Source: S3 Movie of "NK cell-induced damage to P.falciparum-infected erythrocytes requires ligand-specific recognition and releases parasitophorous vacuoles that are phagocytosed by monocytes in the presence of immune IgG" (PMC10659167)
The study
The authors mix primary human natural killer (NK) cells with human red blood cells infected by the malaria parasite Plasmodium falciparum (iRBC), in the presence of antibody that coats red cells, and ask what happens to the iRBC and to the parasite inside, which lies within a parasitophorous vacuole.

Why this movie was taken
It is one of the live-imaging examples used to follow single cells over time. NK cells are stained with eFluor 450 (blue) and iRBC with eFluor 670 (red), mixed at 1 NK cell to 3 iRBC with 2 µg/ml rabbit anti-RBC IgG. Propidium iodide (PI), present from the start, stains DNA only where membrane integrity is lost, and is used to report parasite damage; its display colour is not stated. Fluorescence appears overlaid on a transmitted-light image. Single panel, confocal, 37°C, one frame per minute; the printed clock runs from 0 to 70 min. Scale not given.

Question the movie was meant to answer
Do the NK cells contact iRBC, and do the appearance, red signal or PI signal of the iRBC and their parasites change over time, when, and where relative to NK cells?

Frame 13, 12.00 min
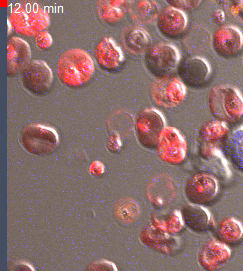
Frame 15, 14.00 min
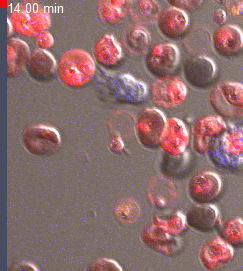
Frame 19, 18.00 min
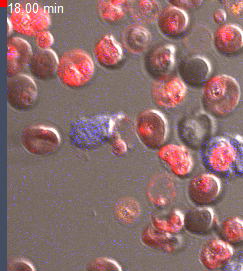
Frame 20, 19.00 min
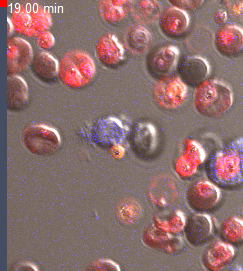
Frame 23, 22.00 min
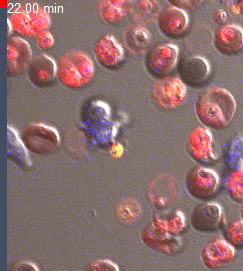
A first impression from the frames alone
A released parasite-like body stays closed to PI while alone, then becomes PI-like within minutes of NK contact. Seen: the host iRBC empties by frame 10. Its compact eFluor 670-labelled body has no distinct signal while no NK cell is near. An NK cell is almost against it by frame 17 and over the ghost by frame 19. The PI-like signal appears at frame 20 and is near its plateau about a minute later. Established: host lysis alone need not breach the vacuole and parasite membranes. Inference: the NK cell may deliver a second lytic hit to an already exposed parasite, so the host membrane need not be lysed by the same NK cell. This is one event, and delayed spontaneous breakdown could coincide with it.

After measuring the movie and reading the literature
NK contact precedes parasite damage in emptied red cell
In a single event that the source paper already describes, a malaria parasite beside its emptied red cell excluded a damage-reporting dye until about three minutes after a natural killer cell touched it, but another small body nearby took up the dye just as suddenly without being touched.

The event is real, and it is one event. An infected red cell empties between frames 9 and 10, leaving a ghost with a red parasite body tethered at its rim. The body has no PI-like colour for ten frames (green minus blue about -8), reaches about 26 at frame 20 and 67 at frame 21, and stays positive for 50 min. Bleed-through, drift and saturation do not explain this. An NK cell is at the body by frame 17 and on it at frame 20.

The causal reading is weaker than the timing suggests. No movie lacks NK cells or blocks granule release, so cause and mechanism are untested. I therefore looked at five other bodies in the field that no NK cell was seen to touch before any PI change. Three ghost bodies stayed negative throughout. One old ghost gained signal slowly with no NK cell close. One small compact body near the upper right turned PI-like between frames 29 and 30, abruptly, with no NK cell near. Its identity is uncertain, but it is the kind of event the first reader said would count against the idea. Also, an NK cell had passed close to the ghost at frames 14-15, and an iRBC beside that path turned PI-like at frames 19-20.

The flow data do not settle it. NK cells plus IgG give more permeable cells and more PI-positive cells overall (Fig 2F). But in the representative plots at 2 ug/ml and 3 h, the PI-positive share of permeable cells is 38% with NK cells and 60% without. Recently made ghosts may lower the first figure, so this is a caution and not a refutation.

I put contact as the cause in this event at about 60%, spontaneous breakdown at 25%, and the earlier pass at 12%. A second hit delivered by granules, and host lysis by a different agent, are inference.

None of four other movies repeats the order cleanly: S2 has ghosting then PI under one attached NK cell, S1 hides the ghost step, S4 and S5 lack PI.

The paper reports this very event: a PI-negative parasite in a ghost became PI-positive 3 min after contact, shown frame by frame in S3 Fig, with the untouched ghost noted and the inference that NK cells accelerate damage inside ghosts. Granulysin rupturing membranes around late parasites offers a known mechanism. Nothing in the positive claim is new; what I add are the untouched bodies that also gained dye, which narrow it.

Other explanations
1) Spontaneous delayed breakdown coinciding with contact (about 25%). For: an untouched small body turned PI-like within one frame, an old ghost slowly; PI-positive cells without NK cells in S2 Fig. Against: two gains among five bodies over about an hour make a chance match within 3-4 min of contact unlikely, though the event was picked after the fact.
2) Delayed effect of the earlier NK pass at frames 14-15 (about 12%). For: an adjacent iRBC brushed or nearly so in that pass became PI-like at frames 19-20. Against: the body was about 40 px away; the rise fits direct contact better.
3) Bleed-through, focus or display artefact (under 3%). Against; the signal lasts 50 min.
Within the 60% for contact, mechanical rupture versus secreted molecules cannot be told apart; the ghost is seen displaced at frames 22-25, after PI began.

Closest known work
Nearest: PMC10659167 (source, opened): same event, timing, control and inference. Nothing in the positive claim is left as new; left over are only the counter-observations above.
PMC6019063 (passages opened): NK ADCC lyses iRBC and inhibits growth; no exposed-parasite PI step in what I read.
PMC8170093 (passages opened): purified granulysin on late iRBC releases parasite LDH, indicating rupture of all membranes; possible mechanism, no NK contact with a ghost.
PMC8410835 (abstract only): additive sublethal CTL hits on tumour cells.
PMC8903247 (abstract opening only): contact-dependent NK killing of extracellular Pseudomonas.

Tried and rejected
Bleed-through; drift, duplicates, saturation. The automatic NK mask as contact detector (misses frame 14). Earlier version used one untouched control; widening to five found two PI gains, so the causal probability was lowered from 75% to 60%. A small red cell at upper left burst at frames 27-28 with the NK cell a few px away and a weak signal; not counted, because it was not exposed beforehand. The left cluster overlaps too much to order ghosting and PI per cell.

